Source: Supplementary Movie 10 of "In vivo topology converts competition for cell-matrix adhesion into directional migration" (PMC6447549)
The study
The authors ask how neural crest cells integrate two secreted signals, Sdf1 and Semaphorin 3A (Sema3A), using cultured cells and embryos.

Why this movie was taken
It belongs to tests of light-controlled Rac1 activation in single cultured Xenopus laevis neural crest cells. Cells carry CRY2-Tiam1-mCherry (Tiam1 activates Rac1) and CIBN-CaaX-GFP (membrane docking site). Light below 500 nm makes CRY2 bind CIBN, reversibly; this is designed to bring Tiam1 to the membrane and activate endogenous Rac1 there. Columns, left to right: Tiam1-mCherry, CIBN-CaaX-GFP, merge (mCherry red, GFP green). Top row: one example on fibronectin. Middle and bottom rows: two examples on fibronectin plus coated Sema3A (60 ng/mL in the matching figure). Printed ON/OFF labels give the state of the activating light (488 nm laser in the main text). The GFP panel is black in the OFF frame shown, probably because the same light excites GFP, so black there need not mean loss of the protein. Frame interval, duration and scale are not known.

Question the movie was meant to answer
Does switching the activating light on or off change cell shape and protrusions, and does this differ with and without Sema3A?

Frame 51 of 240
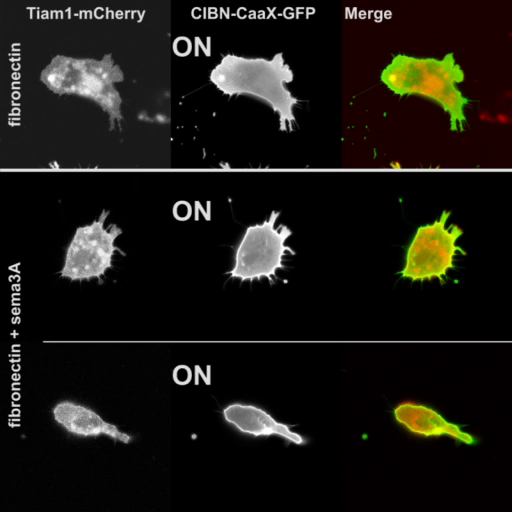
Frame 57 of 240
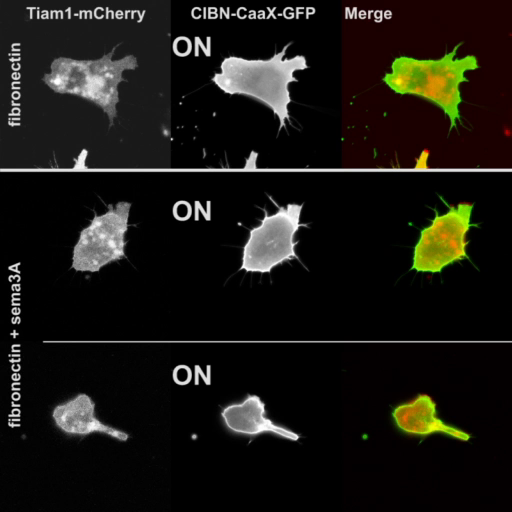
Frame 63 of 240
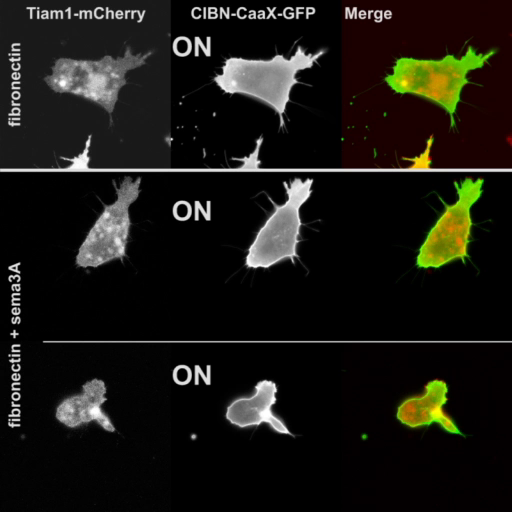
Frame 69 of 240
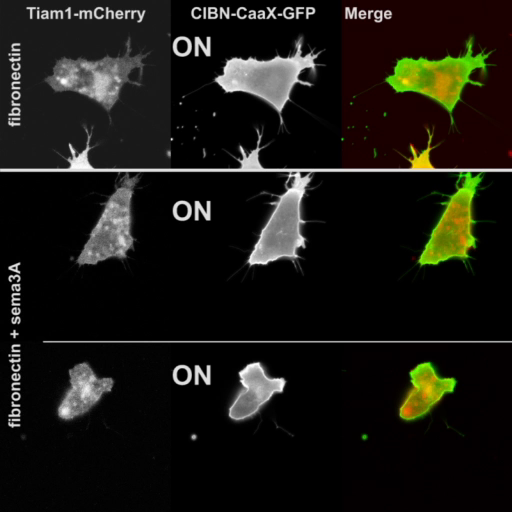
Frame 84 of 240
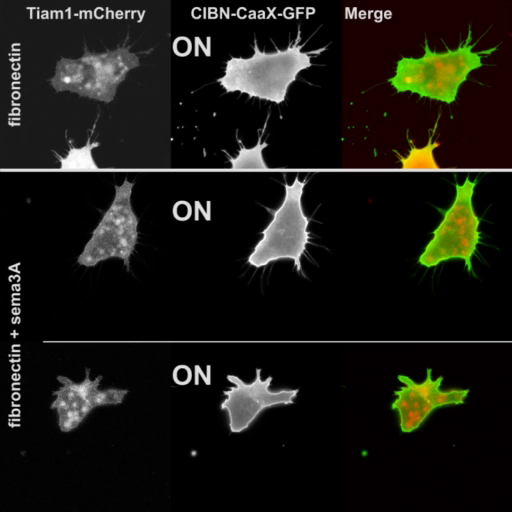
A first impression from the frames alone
The fibronectin cell's fronts turn away from an approaching neighbour. Seen: the neighbour's processes enter from about 45-49 and reach toward the fibronectin cell by 84. The paddle on that side shrinks to a taper (55-72), growth shifts to the far upper corner, and the dark-period lobe (102-117) also points away. The Sema3A cells have no such neighbour in view. Inference: contact or short-range repulsion, not intrinsic competition alone, could choose the winning front. This would confound the comparison between fibronectin and Sema3A.

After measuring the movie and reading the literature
Front switch starts before the neighbour arrives
In the one cell where it can be watched, a neural crest cell begins swapping one leading edge for another before its neighbour advances and before any visible contact, and 6 of 12 comparison cells swapped fronts too without an approaching neighbour, so the neighbour is not shown to be the cause, although no such swap was confirmed in cells on plain fibronectin.

What is missing comes first. There is one cell with an approaching neighbour, and no isolated Tiam1 cell on fibronectin going through the same OFF/ON cycle. Fibronectin-only cells in the other movies did not swap fronts by my rule (0 of 3). The neighbour's role can therefore be neither shown nor fully excluded.

The shape changes are real. During the light-on block the lower-right paddle falls from about 635 px of protrusion area (frames 45-48) to 294 (57) and 203 (69), while the upper-right front rises from 38 to 663 px. The bud is visible by frame 48. The rule finds this swap in 6 of 6 settings.

The proposed order does not hold. Filopodial tips of the neighbour are in view from frame 42, but its main advance comes at 57-69. At frame 55 the gap is still 33-42 px at every threshold tried, against a cell about 90 px long. A filopodium first comes close enough to touch at 84-89. Visible contact thus cannot have started the switch; an unseen thin process or a signal at a distance could have. The facing edge gives mixed evidence: filopodia increase at 79-82, then fall to one at 85. The dark lobe points away, but the light was switched off as the possible touch occurred.

Do cells swap fronts without an approaching neighbour? By the same rule, in at least 4 of 6 settings, 6 of 12 do; 3 of 12 in all settings. The closest match is the lower Sema3A cell in the same movie: its lower-right tail goes from 307 to 7 px as an upper lobe takes over. It passes 4 of 6 settings and touches the panel edge in some pictures. The middle Sema3A cell passes all six, but may simply be growing out from a rounded state. So swapping does not need a neighbour in these cells, most of them on Sema3A or with Sdf1; for plain fibronectin this is not shown.

The best explanation remains ordinary turnover of unstable fronts, helped by light (about 65%); the authors report protrusions 2-3 min after light on. Isolated Xenopus neural crest cells are known to make unstable protrusions in all directions, and contact inhibition is known in them too (PMC2913244). The source paper plots area and protrusion size, not direction, and pools 15-20 cells per condition. One neighbour is a minor caution.

The needed test: many light-activated fibronectin cells, with and without neighbours, protrusion direction timed from first contact, as in collision assays (PMC12083869).

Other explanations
A. Classical contact inhibition started the switch (about 5%). For: known in these cells; end state points away. Against: no visible contact until f84-89, about 9 pictures after crossover.
B. Repulsion at a distance, or by undetected thin filopodia, biased which front won (about 17%). For: tips in view from f42; no swap in 0 of 3 fibronectin cells without an approaching neighbour. Against: gap still 33-42 px at f55 at every threshold, and 6 of 12 cells swap without it. Untested, not excluded.
C. Light onset reset the fronts: part of the best explanation. Against as sole cause: fronts also shifted in the dark (by eye), and swaps occur in Movie 8 without Tiam1.
D. Debris beside the lower-right front (about 8%). For: bright blobs lie there at f35-48 and leave by about f60 as the paddle shrinks. Against: one coincidence.
E. Display or registration artefact (about 2%): the switch is seen in both channels with a stable static spot. The remainder is unknown.
F. Separate question, the late lobe: contact at f84-89 shaped it (about 15%). For: the lobe follows from f98; the neighbour's filopodium bends and withdraws; facing filopodia drop to 1 at f85. Against: light went off at about f87.

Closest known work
Nearest, opened: PMC2913244 (Xenopus neural crest). Isolated cells make many small, unstable protrusions in all directions, ascribed to an intrinsic mechanism; contact lowers Rac1 at the contact and raises it at the free edge; collisions change direction. Same: cells, front turnover. Differs: no light-driven Tiam1; a single front paddle of this size, and a neighbour near but not visibly touching. Left as new: at most one unreplicated light-activated example; nothing established.
PMC12083869, opened: single-cell collision assay timed from contact, using only cells with no interaction about 10 min before and after. Same: the needed test. Differs: no optogenetics; movement, not protrusion, measured.
Abstracts only: PMC4552721, PMC5988567, PMC3877381 (contact inhibition in neural crest); PMC10150694 (competing fronts in neutrophil-like cells); PMC3914813 (lamellipodia repeatedly appear and retract).

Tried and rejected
First gap measurement included the row below; redone. First sector measure of the lower Sema3A cell clipped its top; redone. Net protrusion vector in the dark: noise, and the broad lobe is absorbed by the core. My earlier statement that isolated cells swap "the same way" was picked by eye; under one rule with 6 settings it is 6 of 12 cells and 0 of 3 on fibronectin, so it is narrowed. My earlier use of facing-edge filopodia as evidence against repulsion is withdrawn to "mixed" after counting (2, 4, 7, 1). The sector method is noisy for Movie 11 and for cells touching panel edges; the rule counts are therefore rough, and the settings were chosen by me.

